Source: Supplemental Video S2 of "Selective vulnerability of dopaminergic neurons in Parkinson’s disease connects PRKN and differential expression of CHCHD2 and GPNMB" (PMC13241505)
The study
The authors put a fluorescent reporter into the tyrosine hydroxylase (TH) gene of human induced pluripotent stem cells, differentiate the cells into cultures containing dopaminergic neurons, and compare mitochondria and gene expression in TH-positive and TH-negative cells from Parkinson's patients with PRKN mutations and a control.

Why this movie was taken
It is a proof of concept for the TH-EGFP version of the reporter, which leaves the red channel free for dyes. The culture is unsorted and live; the text suggests a healthy control line, but the video legend does not name it. Green should be EGFP, marking TH-expressing (dopaminergic) cells; red should be TMRM, a dye that accumulates in mitochondria according to their membrane potential (100 nM, 30 min before imaging). Valinomycin, a potassium ionophore (10 µM in the methods), is added two to three seconds after the video starts. Confocal, 40x oil objective, single merged panel. Playback is 15x; the methods give 1 frame per second. No clock or scale bar is visible in the frames supplied.

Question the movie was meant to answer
Can mitochondrial membrane potential be followed live in EGFP-positive and EGFP-negative cells, and how does the TMRM signal behave in each after valinomycin?

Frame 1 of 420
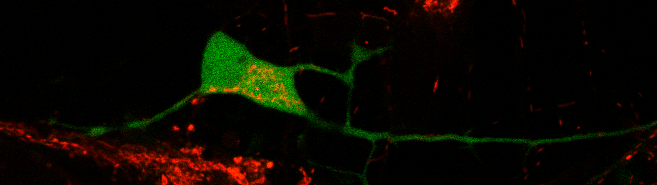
One dopaminergic neuron, identified by EGFP expressed from the TH locus, lies among EGFP-negative cells whose identity the markers do not give. EGFP fills its soma, branching neurites and a long thin process. Mitochondria crowd one side of the soma, while the smooth, mitochondria-free side is probably the nucleus, which EGFP can enter.

Normally the respiratory chain pumps protons out of the matrix, leaving it strongly negative. This potential drives ATP synthesis, calcium uptake and protein import, and it concentrates the cationic dye TMRM. Valinomycin will carry potassium down its electrochemical gradient into the matrix, which should dissipate the potential, release TMRM and possibly swell the organelles.

This frame is the baseline before the drug. The mitochondria are polarised in both cell classes: TMRM marks discrete grains and short tubules in the TH-positive soma, thin threads inside its left neurite and long process, dense networks in the EGFP-negative cells, and slender mitochondria strung in rows outside the EGFP-filled processes, probably inside unlabelled neurites. TMRM looks stronger in the EGFP-negative cells, but mitochondrial density, focal depth, plasma membrane potential and overlap with EGFP could all contribute, so this does not show a higher mitochondrial potential. The useful comparison will be each cell's change from its own baseline.

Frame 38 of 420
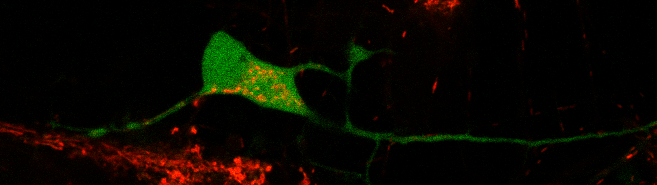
Mitochondria in both cell classes still hold their potential. TMRM remains concentrated in grains and tubules in the TH-positive soma and in the dense EGFP-negative networks, with no clear loss or spread of dye into the cytosol. If each frame is one second, two to three seconds of 15x playback puts valinomycin at about frames 30 to 45, so most or all of this interval is probably still baseline. It gives no evidence of resistance to the drug.

The mitochondria are not static. Slender ones outside the EGFP-filled processes change position or leave the optical section, while others appear nearby, and the soma grains rearrange slightly. Motor-driven transport along microtubules probably contributes, as in other neurons, although focal drift could also bring organelles in and out of view. The TH-positive neuron keeps its shape and EGFP. Because the mitochondria move, individual spots that vanish cannot be read as depolarisation; a valinomycin effect should appear across many mitochondria together.

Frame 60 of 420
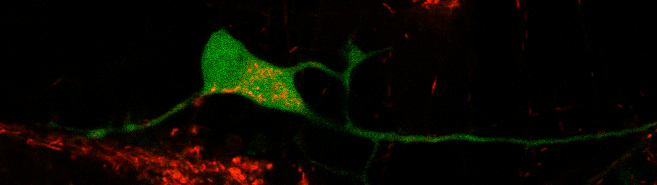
The mitochondria in both cell classes still hold most of their TMRM, so the population has not lost its potential, although the expected time of valinomycin addition has probably passed. The grains in the TH-positive soma and the dense EGFP-negative network remain distinct, with no general rise of dye in the cytosol. If the drug is in, it may still be mixing and reaching the cells; TMRM also has to leave the matrix after the potential falls, so its signal can lag.

Local changes are present. An EGFP-negative mitochondrial cluster just below the TH-positive soma becomes dimmer and more diffuse, and some mitochondria in the network below look rounder. This could be early depolarisation with potassium-driven swelling, but a small focus shift would look similar, and neighbouring clusters stay sharp. A slender mitochondrion nearby pivots and then disappears, more likely by leaving the optical section than by depolarising. The TH-positive neuron keeps its overall shape and EGFP.

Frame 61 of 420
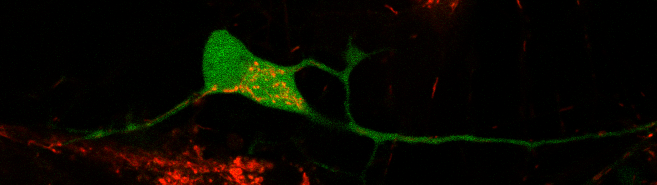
The mitochondria in both cell classes remain polarised, and the abrupt change over this single frame is best explained by a different optical slice through the culture rather than a loss of potential. TMRM fades along the EGFP-negative network to the left, and the short mitochondria between it and the TH-positive neurite blur almost away. In the same step, grains in the TH-positive soma become crisper and more tubular, and a thread of mitochondria along its left neurite becomes easier to follow. The fine EGFP-filled branches change slightly too, although EGFP does not report potential.

Valinomycin would not be expected to sharpen one set of mitochondria while dimming another within about a second, and the TH-positive cytosol shows no spread of released dye. Adding liquid to the dish could have nudged the focus, so the drug may be arriving about now, later than I estimated. The local blurring I raised as possible early depolarisation at frame 60 now looks more like focus drift.

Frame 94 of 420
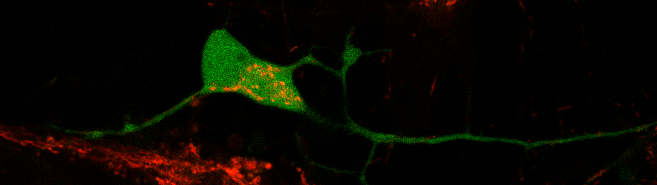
The mitochondria in both cell classes still hold a substantial potential roughly a minute after the estimated valinomycin addition, and at least one is still being transported. Inside the long TH-positive process, a rod-shaped mitochondrion travels away from the soma, covering about two thirds of a soma length by frame 90 and then stopping. Run and pause are typical of motor-driven axonal transport, so ATP and microtubule tracks are still available there.

In the EGFP-negative network on the left, TMRM grows stronger from about frame 83, and long, interwoven mitochondria stand out by frame 94. Mitochondria losing potential to a potassium ionophore would not be expected to regain dye like this, so their return supports a focus change as the cause of the fading at frame 61.

The TH-positive soma keeps distinct TMRM grains, with only a slight rise of dye over the probable nucleus. In its left neurite, a mitochondrion inside an EGFP-filled swelling fades, as does much of the thread nearer the soma. The EGFP outline changes too, so a shifting section probably explains much of this, although transport or local depolarisation remains possible. The drug may not have reached these cells effectively, or a partial fall in potential may be hidden by the focus changes.

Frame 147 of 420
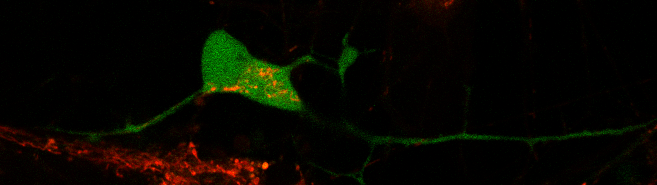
The mitochondria in the thin neurites now lose their TMRM in both cell classes, while those in the cell bodies keep theirs. In the field on the side of the long TH-positive process, about 25 slender mitochondria are distinct at frame 94, 22 at frame 120 and only about six at frame 147. They fade one after another rather than together.

Inside the long TH-positive process, the mitochondrion that had stopped moving fades in place between about frames 102 and 130, while the EGFP around it hardly changes and diffuse dye in the shaft rises slightly. Depolarisation is therefore a better explanation there than focus drift, although EGFP nearer the soma does fade, so a shifting section contributes to the losses in that stretch. Neurites may be affected first because a thin shaft has much membrane for its volume and each mitochondrion stands alone, but this is a guess.

The TH-positive soma keeps its bright row beside the probable nucleus and most of its grains; some near the lower edge become sparser, and a curled tubule appears toward the neurite base. Dye over the probable nucleus rises only slightly. The EGFP-negative network stays thread-like.

At the edge of that network, a round body brightens by frame 103 and persists. Its apparent signal in both channels fits an autofluorescent lysosome or lipofuscin granule better than TMRM alone.

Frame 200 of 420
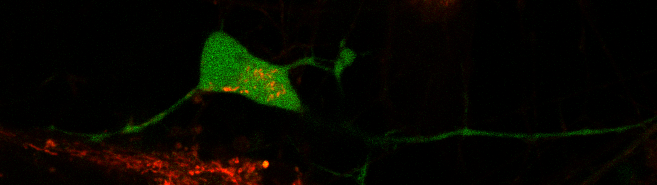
The slender neurite mitochondria are now almost all depolarised, and the TH-positive soma has begun to release dye, about two and a half minutes after the estimated valinomycin addition. In the field beside the long process, four remain distinct at frame 160 and about one by frame 178, while the shafts that held them come into view as continuous, faint TMRM haze. The same happens inside the long TH-positive process, so the loss is not confined to one cell class.

In the TH-positive soma, grains at the neurite base fade and the row beside the probable nucleus shortens, though its centre stays bright. Dye over the probable nucleus roughly doubles across this interval, with EGFP in the same place nearly unchanged. Some TMRM is therefore leaving the matrix while most grains are still visible, as expected of a partial loss of potential. EGFP fades where the long process leaves the soma, and another abrupt section change occurs at frame 181, so the loss of individual grains remains less certain than the rise in haze.

The EGFP-negative network keeps its threads and nearly its full TMRM signal. A small cluster projecting from its upper edge blurs and re-forms, and the network softens slightly at frame 200, which movement or focus can explain. Cell bodies thus outlast neurites, but a difference between TH-positive and EGFP-negative cells is not shown.

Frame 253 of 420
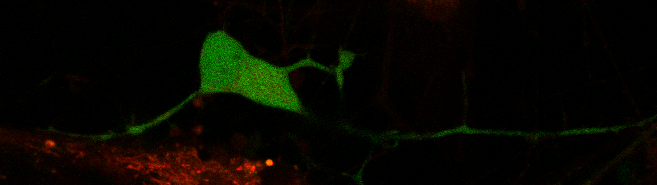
The mitochondria of the TH-positive soma now lose their potential together. Their TMRM grains are still distinct at frame 209, fade and blur by 218, are nearly gone by 227 and are lost by 235, including the bright row beside the probable nucleus. The diffuse TMRM that had begun to rise reaches its peak as the grains vanish, filling the cytoplasm and, less strongly, the probable nucleus. The soma outline and EGFP barely change, so focus drift cannot readily explain this. In cultured hippocampal neurons, uncoupling with FCCP likewise moves TMRM from mitochondria into diffuse cell fluorescence [PMC3587568].

Potassium entry through valinomycin is the likely cause, though a collapse within about 25 seconds after minutes of delay could include permeability transition or light damage. The soma follows the thin neurites by more than a minute, so position within the cell, and not only cell class, goes with the order of loss.

The EGFP-negative network keeps filamentous TMRM through frame 244 and is only dimmer and hazier by 253. It is therefore losing potential later than this neuron, perhaps because of drug access or greater pumping capacity; one neuron cannot establish a cell-type rule.

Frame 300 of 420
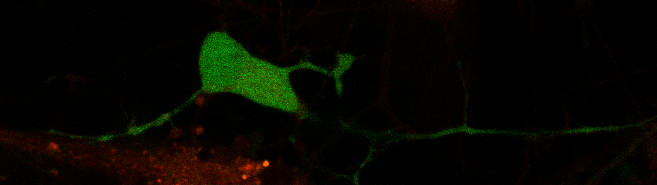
The EGFP-negative network now follows the TH-positive soma into depolarisation. Its TMRM filaments shorten and blur by frame 261, break into patches by 269 and are mostly replaced by haze by 277, leaving a few short rods, while the surrounding cytoplasm fills with dye. The steep part takes roughly half a minute, and its midpoint lies about 40 seconds after the soma's. The lag could reflect drug access, or a larger mitochondrial mass and pumping reserve.

The haze dims only slowly, perhaps because the plasma membrane potential still holds dye in the cytosol. Several round spots stay bright beside the probable autofluorescent body; they may be similar lysosomes or, less likely, swollen mitochondria still polarised.

The TH-positive soma shows no recovery of grains, yet keeps EGFP and its outline, so its plasma membrane has probably not ruptured. A rounded, dye-filled, EGFP-poor body slides down its flank from the base of the upper branch to its lower tip between about frames 255 and 290. It is probably a swelling of an unlabelled neighbour's process rather than a bleb of this neuron, which should contain EGFP. The left neurite bulges at a fine side branch and thins nearer the soma by frame 300, possibly early beading from ionic or energy stress, though cargo movement or focus could contribute.

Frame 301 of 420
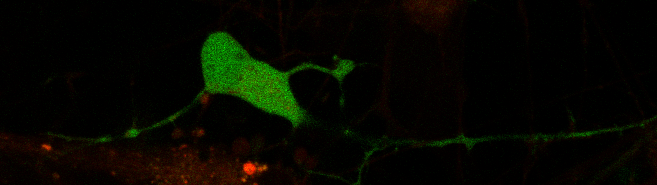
The mitochondria in both cell classes remain depolarised. The tissue does not plausibly rearrange this much in a second, so a new optical section, or a gap in the recording, best explains the step: the TH-positive soma's lower tip, several fine EGFP-filled branches and the EGFP-negative cells all change together, and the dye-filled body beside the soma's tip disappears from view. This view is useful because it still shows no mitochondrial network in either cell class and no rows of slender mitochondria in the neurites. That strengthens the case that dye left the organelles, rather than the organelles leaving focus. A short bright rod at the network's upper edge and a few spots in the TH-positive cytoplasm, one near its tip, could be residual mitochondria or other dye-holding compartments.

The haze in the EGFP-negative network is weaker, but the section change prevents reading this as dye leaving the cells. Faint rounded bodies beside it stand out more, possibly membrane blebs. A larger bright body signals mainly in the TMRM channel, so autofluorescence may not explain every bright spot. The left neurite's swelling also changes with the section, which weakens my suggestion of early beading at frame 300.

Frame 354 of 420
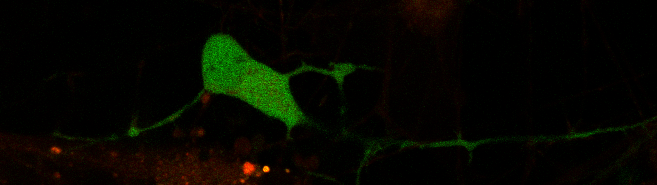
The mitochondria in both cell classes stay depolarised for roughly another 50 seconds, with no TMRM threads re-forming, so the collapse is sustained rather than a brief flicker of potential. The dim spot near the TH-positive soma's tip is lost by about frame 327, and the short rod at the network's edge by about 335, through late depolarisation or by leaving the section.

The TH-positive cytoplasm still holds diffuse dye while the probable nucleus holds less. It loses only about a tenth of this signal, whereas the EGFP-negative network's haze falls by about a quarter. Slow leak across the plasma membrane, bleaching or focus drift could cause either. Valinomycin also lets potassium cross the plasma membrane, which may keep the cell interior negative and retain the dye for now. Soma shape and EGFP are largely unchanged, so there is no sign of rupture. Small TMRM-tinted, EGFP-poor patches persist in the cytoplasm and could be depolarised mitochondria or other organelles.

Beside the large bright body in the EGFP-negative area, one granule brightens in both channels from about frame 336 as neighbouring ones fade. Moving autofluorescent lysosomes fit better than repolarising mitochondria, but gradual focus drift, also suggested by changing neurite branches, could contribute.

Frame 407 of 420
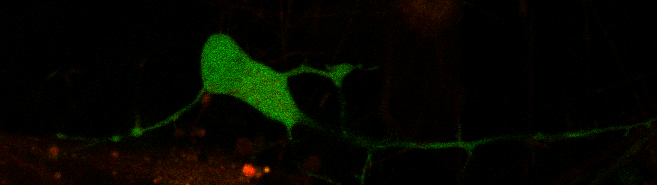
The mitochondria in both cell classes stay depolarised for roughly another 50 seconds. No TMRM threads or network re-form, so the cells have not restored a potential large enough to reconcentrate the dye. The TH-positive cytoplasm still holds diffuse TMRM, with less over the probable nucleus, and from about frame 389 a few small puncta stand out in it, one near the soma's lower tip. They are scattered and few, so lysosomes or other dye-holding bodies are likelier than repolarised mitochondria. The EGFP-negative network's haze weakens slightly, which could be slow dye loss across the plasma membrane, bleaching or focus drift.

The granule that had brightened in both channels dims again by about frame 389, while the large TMRM-channel body beside it persists. That reversal fits movement through the section and argues further against repolarisation.

The TH-positive soma keeps its shape and EGFP, so there is still no sign of rupture. Small swellings are distinct along its left neurite from about frame 363 and persist. EGFP bulges were already present along this stretch before the soma collapsed, and other EGFP-filled branches fade or sharpen over the same period. Existing varicosities coming into the section therefore fit better than new beading from ionic or energy stress.

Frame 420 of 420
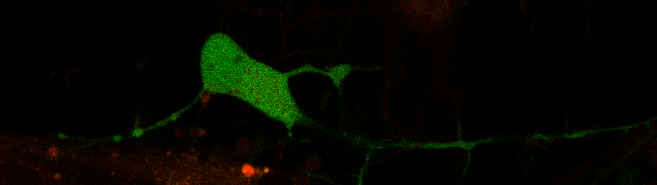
The mitochondria in both cell classes stay depolarised through the last 13 seconds or so, with no network of TMRM grains or threads returning. The TH-positive cytoplasm keeps its diffuse dye, and the soma keeps its shape and EGFP, so its membrane still shows no sign of rupture. The swellings along its left neurite neither grow nor multiply, which gives no support to progressive beading.

The few puncta in the soma, including the one near its lower tip, persist throughout. Lysosomes remain likelier than repolarised mitochondria, because no threads or rows form around them. One small TMRM-channel spot also appears in the EGFP-negative area by frame 416, too isolated to indicate recovery.

Overall, TMRM reports potential loss in both classes, in an order set at least partly by place within the cell: the thin neurites of both classes first, then this neuron's soma, then the EGFP-negative network. With one TH-positive cell, shifting focus and uncertain drug arrival, that order does not establish a cell-type difference.

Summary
Respiratory chain pumping keeps the mitochondrial matrix negative, which concentrates TMRM there. Valinomycin carries potassium into the matrix and dissipates that potential. At one frame per second, the drug arrives at about 30 to 45 s. Before this, TMRM marks grains in the one TH-positive soma, threads inside its neurites, dense EGFP-negative networks and slender mitochondria, probably in unlabelled neurites.

The loss then spreads by place. Slender neurite mitochondria, inside and outside the EGFP-filled processes, fade one by one: in one field about 22 remain at 120 s, six at 147 s and one at 178 s, and faint haze is left along the shafts. Transport was still running in the TH-positive process until about 90 s. The TH-positive soma starts releasing dye by 200 s and loses its grains together at 209 to 235 s (midpoint about 213 s). The left-hand EGFP-negative network follows, mostly at 244 to 280 s (midpoint about 253 s). No network re-forms by 420 s. The TH-positive soma keeps EGFP and its shape, so rupture is unlikely, and potential loss, not cell loss, best explains the change.

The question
The movie answers the question partly. It clearly shows that TMRM can be followed live beside EGFP: mitochondria are distinct in both classes at frames 1 and 61, and both networks are lost by 301. Dye moves from organelles to diffuse haze: over the TH-positive nucleus it rises about sixfold by 235 s, with EGFP nearly unchanged, then declines. The legend's loss "after 15 seconds" of playback, about frame 225, matches the soma's collapse.

It does not show that TH-positive cells respond differently. There is one such neuron, neurites of both classes fail before either cell body, focus jumps at frames 61, 181 and 301, and drug arrival is unmarked. Without a vehicle control, valinomycin is the likely cause, but light damage is not excluded.

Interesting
1. Collapse is delayed for minutes, then takes roughly half a minute within the soma and within the network, about 40 s apart. Mitochondria may compensate by pumping harder until a shared threshold, perhaps permeability transition; in isolated heart mitochondria valinomycin lowers the calcium load needed to trigger that transition [PMC3849260]. Drug access could also set the delay. The timing is fairly secure, the mechanism is not. Test with cyclosporin A, dose series, vehicle and a perfusion tracer.

2. Neurite mitochondria depolarise before those in cell bodies, in both classes. Thin processes have more surface for drug entry and perhaps less reserve. Confidence is moderate: haze rises in the shafts, and one mitochondrion fades in place while EGFP around it holds, but focus drifted and part of the early fading precedes the expected effect. Test with z-stacks, a potential-independent mitochondrial marker and a neurite marker.

3. Several round bodies stay bright after the networks collapse, one mainly in the TMRM channel. They are probably lysosomes or lipofuscin, less likely swollen polarised mitochondria. I am confident that they persist, but not of their identity. Test with unstained controls, a far-red lysosomal dye, a mitochondrial marker and FCCP.

